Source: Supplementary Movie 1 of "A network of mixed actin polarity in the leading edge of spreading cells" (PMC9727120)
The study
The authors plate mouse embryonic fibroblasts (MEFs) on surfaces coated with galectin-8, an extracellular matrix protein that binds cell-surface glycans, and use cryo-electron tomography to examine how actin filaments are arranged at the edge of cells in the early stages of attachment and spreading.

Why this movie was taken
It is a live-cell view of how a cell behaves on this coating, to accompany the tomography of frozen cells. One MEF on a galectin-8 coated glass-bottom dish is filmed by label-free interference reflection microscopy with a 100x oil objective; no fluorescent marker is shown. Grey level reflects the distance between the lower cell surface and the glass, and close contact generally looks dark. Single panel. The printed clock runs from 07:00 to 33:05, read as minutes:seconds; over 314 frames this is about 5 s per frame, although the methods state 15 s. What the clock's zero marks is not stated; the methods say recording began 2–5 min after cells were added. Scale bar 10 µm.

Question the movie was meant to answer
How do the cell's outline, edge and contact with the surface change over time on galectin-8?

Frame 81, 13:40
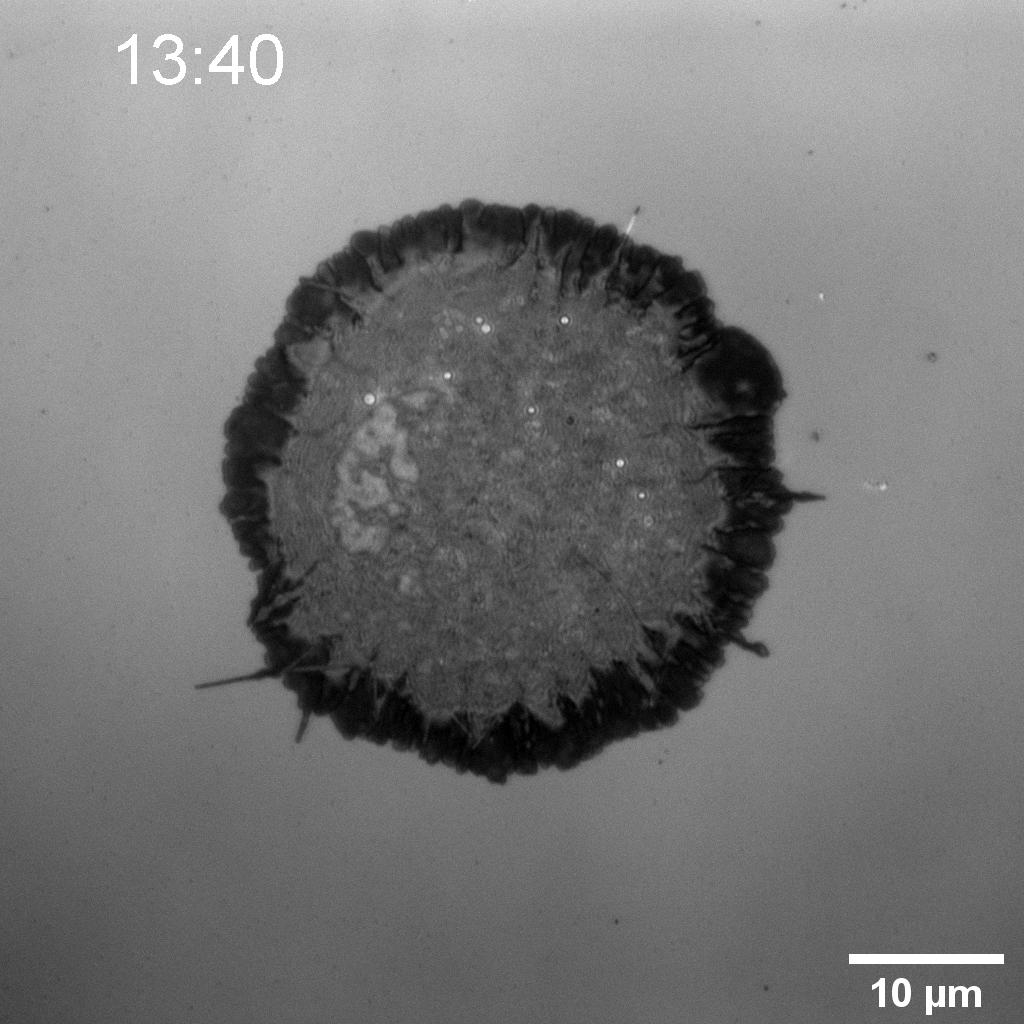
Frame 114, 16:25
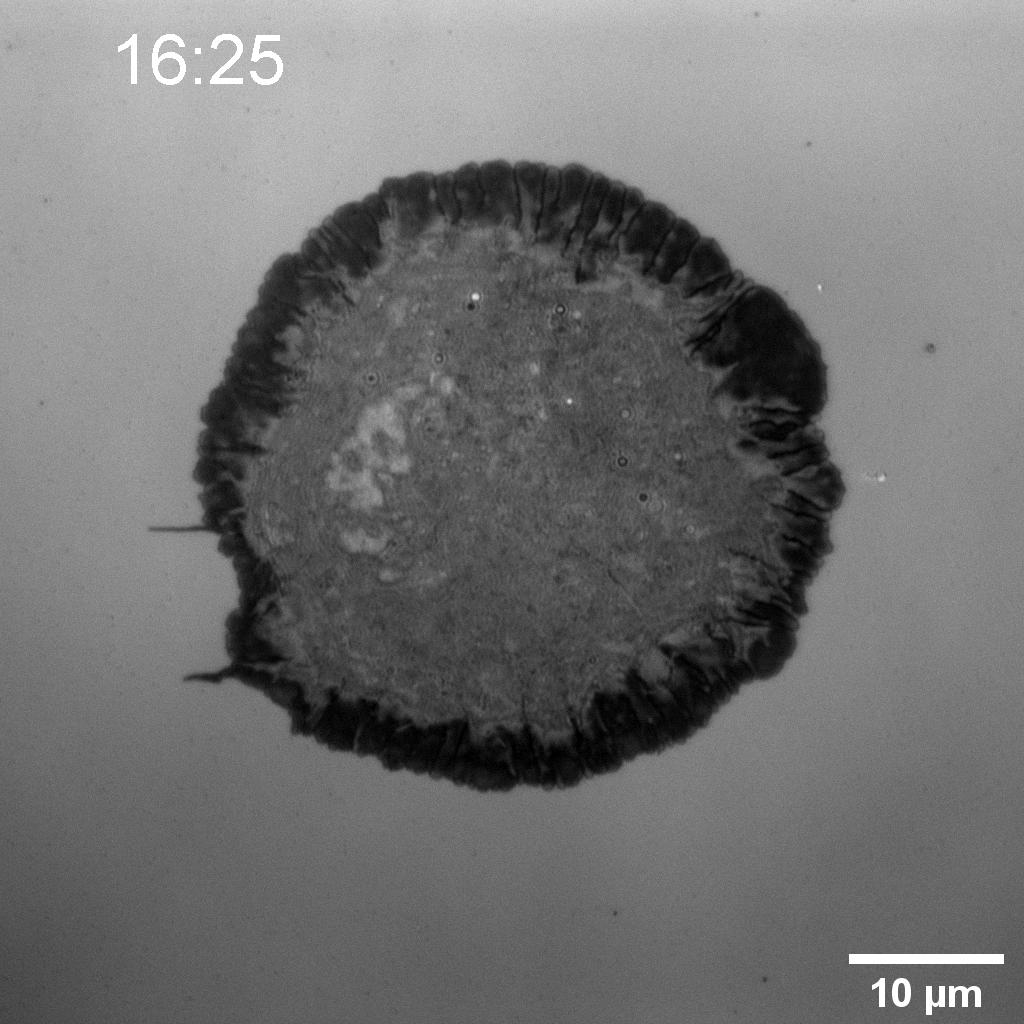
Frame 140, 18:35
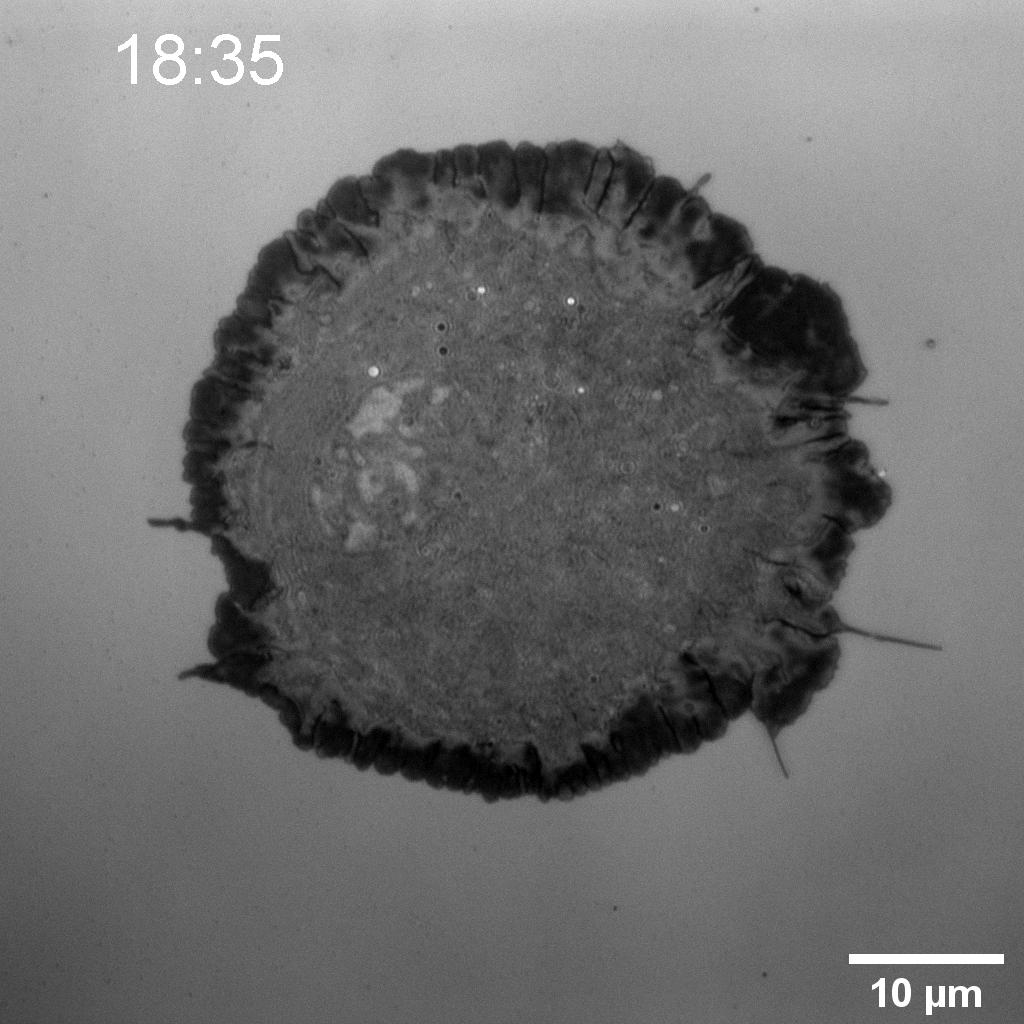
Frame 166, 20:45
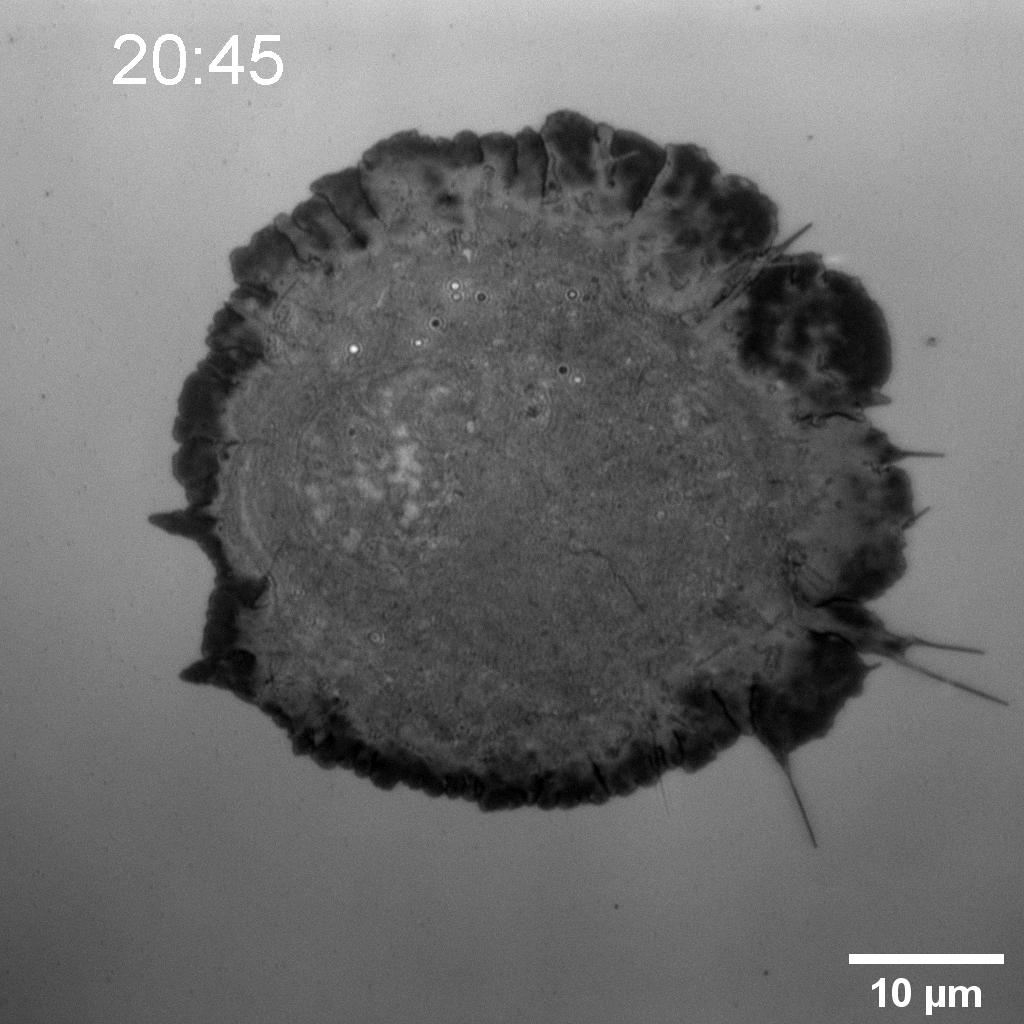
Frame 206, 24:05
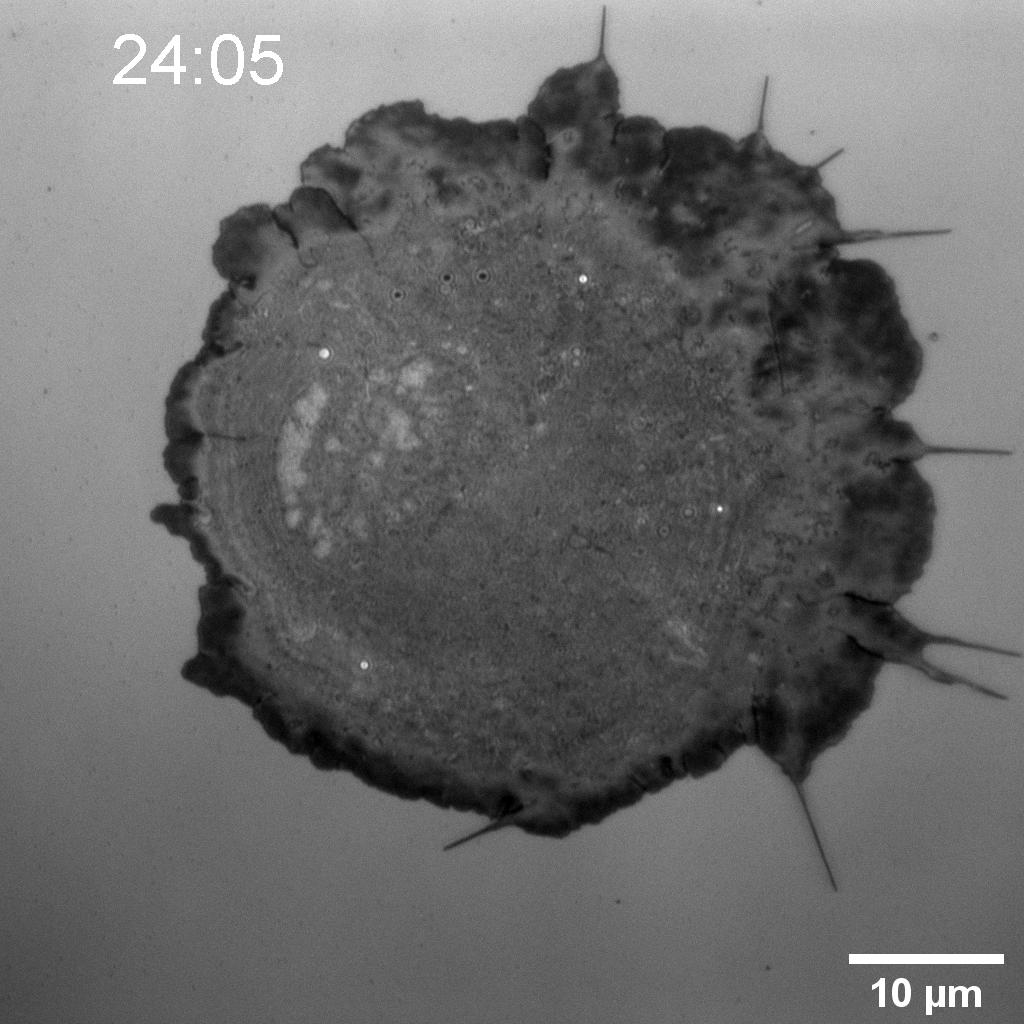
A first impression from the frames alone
Edge jumps forward within seconds once a second filopodium lands: zippering rather than polymerization. Seen (per the 5 s notes): a second spike, faint and bright near its base from 18:50, turns dark along about 6 µm at 19:10. By 19:15 the membrane between the two spikes has advanced about 2.3 µm in 10 s, over ten times the usual edge speed, then creeps at about 1.3 µm/min. The sheets show one spike at 18:55 and two with a filled base at 19:40. Inference: the web already existed above the glass and was pulled into contact by lectin-glycan bonds, so part of the spreading here is adhesive wetting of a preformed membrane sheet. If general, footprint growth overstates actin-driven protrusion. The alternative is a very fast local actin burst.

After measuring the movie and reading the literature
Raised filopodium lands and its web follows
In one event in one spreading fibroblast, a thin finger hovering above the galectin-8 coated glass dropped beside another finger and the gap between them filled by about 2 µm in ten seconds; a hanging membrane touching down would explain it, but that membrane was not seen beforehand.

The decisive tests are missing: no web is seen above the glass before the jump, and there is no height, actin or inhibitor data. What follows rests on one event in one cell.

A fibroblast settling on galectin-8 carries long filopodia. At clock 18:55-19:05 a second filopodium, beside one already lying on the glass, appears only as bright streaks, meaning it is raised. At 19:10 it is dark along about 6.8 µm: it has landed.

The jump is real. Along the midline between the filopodia the contact front moves about 2.2 µm in 10 s, slows over the next frames and creeps at about 0.9 µm/min. It had moved at about 1.0 µm/min, and the cell's 99th percentile was 2-3 µm/min. The gap darkens by about 70 grey levels while a control patch varies by 2. The edge across the first filopodium shows no step. Two cautions: the first 5 s includes the landing shaft and unresolved V, and after that the front runs about five times, not ten times, its earlier speed; and the footprint round the site was already growing at 3.1 µm2 per three frames before landing, against 3.9 after.

Touch-down of a raised web is the best reading (about 0.55). The step starts in the landing frame and decays at once. Beforehand the first filopodium thickened towards the gap, ending close to where the front arrived. Three other protrusions touch tip or patch first and darken back to the body. Against it: no fringe shows in the main gap before landing, the flange is narrow and already dark, so it may be ordinary advance, and the other neighbouring landing followed was filled slowly. An actin burst (about 0.25) or V geometry alone (about 0.15) remain possible. Lectin bonds as the force are untested.

It is not a rule. In ten landings, not a full census, two exceed 212 random-edge controls, three are in the top few per cent and five are nearer ordinary. One of those two is the main event, already fast beforehand; the other is a detached patch touching down. Movie 2 cannot test it.

The source paper uses this movie only for radial, fast, continuous spreading; Fig. 1, supplementary legends and Supplementary Fig. 8 show no such event. The nearest paper, IRM on galectin-8, reports alternating filopodial and lamellipodial waves. Whole-filopodium attachment, lamellipodia between filopodia and adhesive versus protrusive zippering are known. What is left as new is the seconds-scale filling at landing.

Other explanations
1. Fast local actin burst filling the V (about 0.25). For: lamellipodia are known to fill between filopodia; the surrounding footprint was already growing fast before landing; no actin channel. Against: 5-13 µm/min exceeds this cell's p99; the midline step begins in the landing frame and decays within about 20 s.
2. Geometry only: two shafts meeting at a V give an apparent jump because the narrow gap is unresolved (about 0.15 as the whole cause; certain as a contributor). For: the frame 147 front depends on threshold. Against: in 148-150 a sharp concave front between resolved shafts advances by a further 0.5-0.6 µm beyond frame 148, and the patch is as dark as nearby contact.
3. Focus, drift or spliced frames (<0.03): against it, small shifts, steady background, quiet control patch.
4. Within the best reading, descent driven by active filopodial bending or stiffness and not by lectin bonds: cannot be separated.

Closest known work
Nearest: PMC8106957 (opened): IRM of HeLa cells spreading on galectin-8; filopodia first, then alternating waves of filopodial and lamellipodial extension, petals that later fuse; adhesion stronger than on fibronectin; outer filopodial bundles 40-80 nm from the substrate. Same coating and optics. Left as new: a seconds-scale filling of the gap at the moment a raised filopodium lands, not in the passages read.
PMC7281675 (opened): 5 s IRM of platelets; attachment and detachment of entire filopodia on fibrinogen. Same landing; no web fill in passages read.
PMC4776100 (opened): in platelets, lamellipodia are dragged forward between filopodia that made contact first. Same geometry; fluorescence, no raised web.
PMC9455874 (opened): passive 'Brownian zipper' versus 'protrusive zipper', favouring protrusion for neutrophils on IgG. Same concept, whole-cell scale.
PMC4167701 (opened) and PMC2639383 (opened): lamellipodia meeting filopodial adhesions; Arp2/3 spots in filopodia. No zippering in passages read.
PMC2581916 (search opening only): edge velocities of spreading fibroblasts.

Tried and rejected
Drift, repeated frames and brightness steps: none to explain the jump. Full-resolution segmentation returned nothing; redone at half size. First landing survey let filopodial area leak into footprint, so replaced by a wider opening with 212 random-edge controls. There the rule 'each landing makes the edge jump' fails: 2 of 10 above the control maximum, 3 of 10 in the top 1-3%, 5 of 10 with 7-33% of controls at least as large; and the main event was already at 3.1 µm2 per three frames before landing. Second neighbouring landing (frames 169-205): gap closed slowly. Fringe in the main gap before landing: not found. Movie 2: saturated, focus-ambiguous, not used. Searches for zippering between filopodia: no direct match.

